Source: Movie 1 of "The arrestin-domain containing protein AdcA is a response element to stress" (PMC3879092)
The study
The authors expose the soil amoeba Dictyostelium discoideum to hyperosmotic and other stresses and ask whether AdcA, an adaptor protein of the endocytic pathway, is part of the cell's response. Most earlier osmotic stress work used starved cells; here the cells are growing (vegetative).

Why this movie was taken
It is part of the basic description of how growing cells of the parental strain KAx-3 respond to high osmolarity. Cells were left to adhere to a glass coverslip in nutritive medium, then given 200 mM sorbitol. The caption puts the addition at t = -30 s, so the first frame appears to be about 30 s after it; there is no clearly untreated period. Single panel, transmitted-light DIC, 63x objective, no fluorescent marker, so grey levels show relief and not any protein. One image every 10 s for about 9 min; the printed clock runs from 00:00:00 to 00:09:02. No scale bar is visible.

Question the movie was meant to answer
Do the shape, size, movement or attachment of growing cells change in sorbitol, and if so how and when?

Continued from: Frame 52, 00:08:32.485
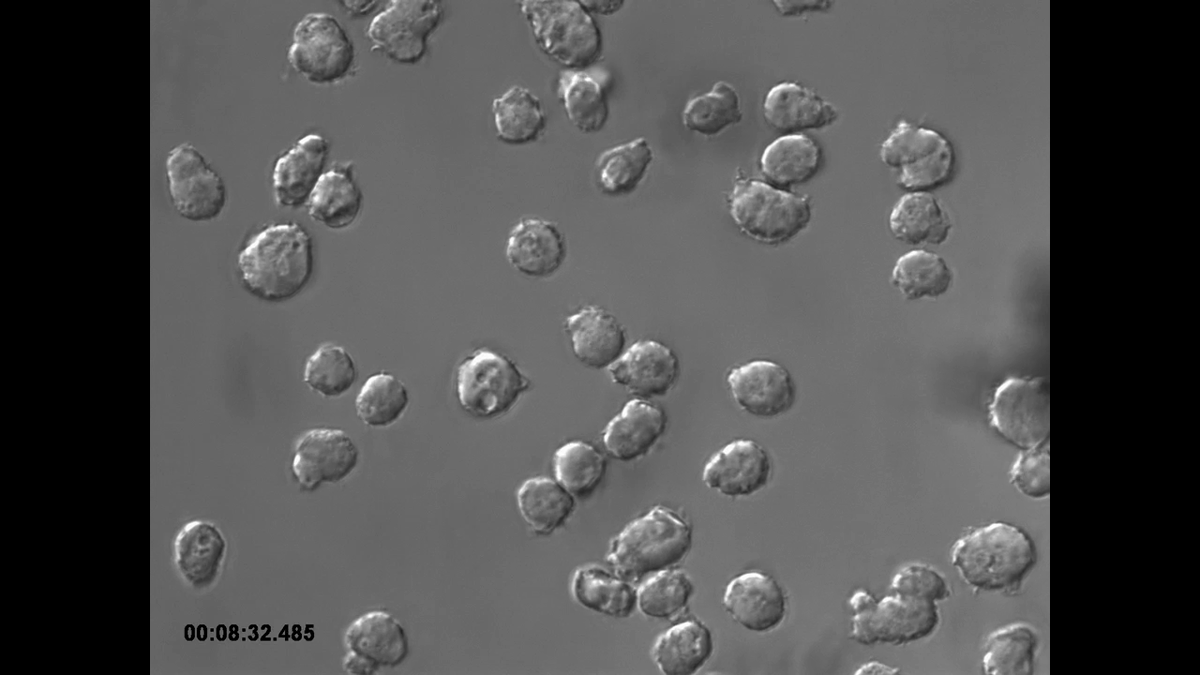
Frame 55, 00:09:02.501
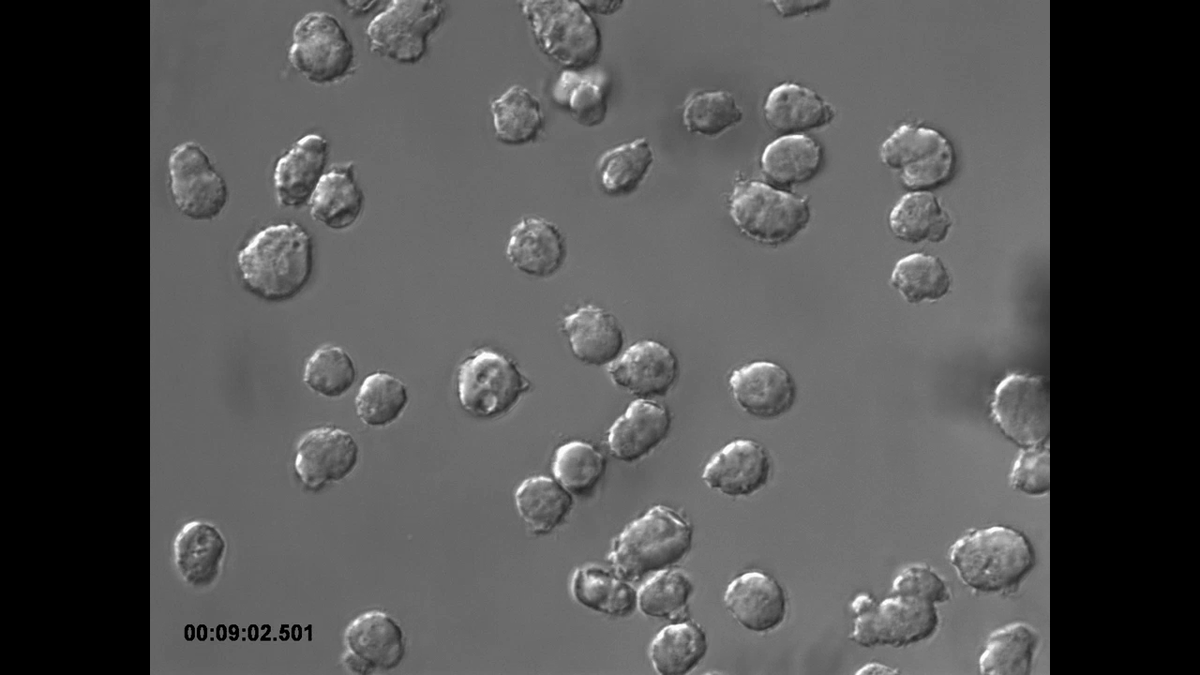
About 570 s into sorbitol, the amoebae remain rounded and in place, while a few cortices still change shape. The tilted cell left of the upper-right cluster flattens its raised bump within about 30 s and becomes an oval. Such reversal suggests a local cortex that can still pull membrane back, although a lobe tilting out of focus could look similar. The cell below the small round pair does not take its lobe back: the notch beside the lobe fills and the lobe merges into a broad shoulder, with no loss of outlined area. Water loss lowers the pressure that drives blebs, and in confined starved cells sorbitol makes blebs fewer and smaller (PMC5051935), so folding or uneven contraction probably explains more of these lobes than blebbing does.

The raised cell of the upper-centre pair goes the other way: its body shortens as rounded, blurred lobes build up above the focal plane, perhaps because it grips the glass weakly. The middle cell of the right-hand column deepens its side notch.

Most outlines, spikes and large vacuoles hold. Rounding and loss of travel, mostly within the first four minutes, thus persist to the end without general respreading; adhesion and volume were not measured directly.

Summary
Growing Dictyostelium amoebae balance actin-driven protrusion against cortical tension and adhesion. Sorbitol should draw water out across the membrane, and in this film the balance tips toward retraction. At clock 00:00, about 30 s into stress, many cells are spread, with thin margins and spikes, though some are already compact. The area they cover barely changes for the first 20 s, then falls. By 01:52 most have drawn in lamellae and long ends, several between fixed spikes that are probably retraction fibres. Ruffling and travel fade in the more resistant cells by 02:42, and by 03:52 the population is nearly stationary and mostly round or oval. Slow trimming of tails and spikes follows. From about 05:00 some cells bulge, fold or form necks, and a few of these bulges later disappear, so the cortex is not inert. No general respreading occurs by 09:02. Water loss, myosin II contraction and weakened protrusion could all contribute, but DIC cannot separate them. In earlier work, cells in high osmolarity shrink at once and round up, packed cell volume falls to between 73% (50 mM sorbitol) and 48% (400 mM) within 5 min, with 200 mM between these, and myosin II leaves its filaments, relocalises and reassembles, apparently strengthening the cortex (PMC1888708).

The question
The movie answers partly. Shape and movement clearly change: comparing 00:00 with 01:52 and 03:52 shows retraction, rounding and loss of travel, mostly within four minutes, with rounding persisting at 07:22 and 09:02. The area covered by cells falls by a little over a quarter, and nearly nine tenths of that loss is over by 03:52. After 02:42 most tracked cells move no more than about an eighth of a cell diameter; the middle cell of the central chain, which shifts by roughly half a diameter, is an exception. Greater relief means some cells may be taller, so reduced volume is likely and not measured. Spread contact with the glass probably decreases, yet cells stay in place and many keep spikes, so detachment is not shown; the underside is invisible. Some neighbours separate while other groups stay together. Without a pre-sorbitol period or untreated control, the film cannot exclude earlier changes or prove that sorbitol caused every one.

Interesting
1. Late lobes and necks form in otherwise arrested cells (top cell of the upper-right cluster from about 05:00; L-shaped, left-edge and bottom-edge cells, 06:12 to 09:02). They could reflect uneven myosin II contraction, excess membrane folding or blebbing, although sorbitol suppresses blebs in confined starved cells (PMC5051935). The shapes are clear, the cause uncertain. Image myosin II, F-actin and a membrane marker at 1 s or faster, and test myosin II-null cells.

2. In the cell beside the small round pair, large vacuoles become distinct by about 01:12, where mostly smaller ones were seen at first, and then persist while its outline compacts. Smaller vacuoles may have fused, or the compartment may resist water loss because its contents balance the medium osmotically; a change of focus as the cell thickens is also possible. Their persistence is fairly certain, their origin and identity unknown. Label macropinosomes with fluorescent dextran and contractile vacuoles with dajumin-GFP, then measure their volumes.

3. Cells respond at different times: the ruffled lower-right cell is still ruffled at 02:12 and smooth only by 02:42, after most others have retracted. Adhesion strength, cell size or cell-cycle stage could set the delay. The timing difference is visible, the explanation a guess. Track many cells from before sorbitol by interference reflection microscopy with a cell-cycle marker.

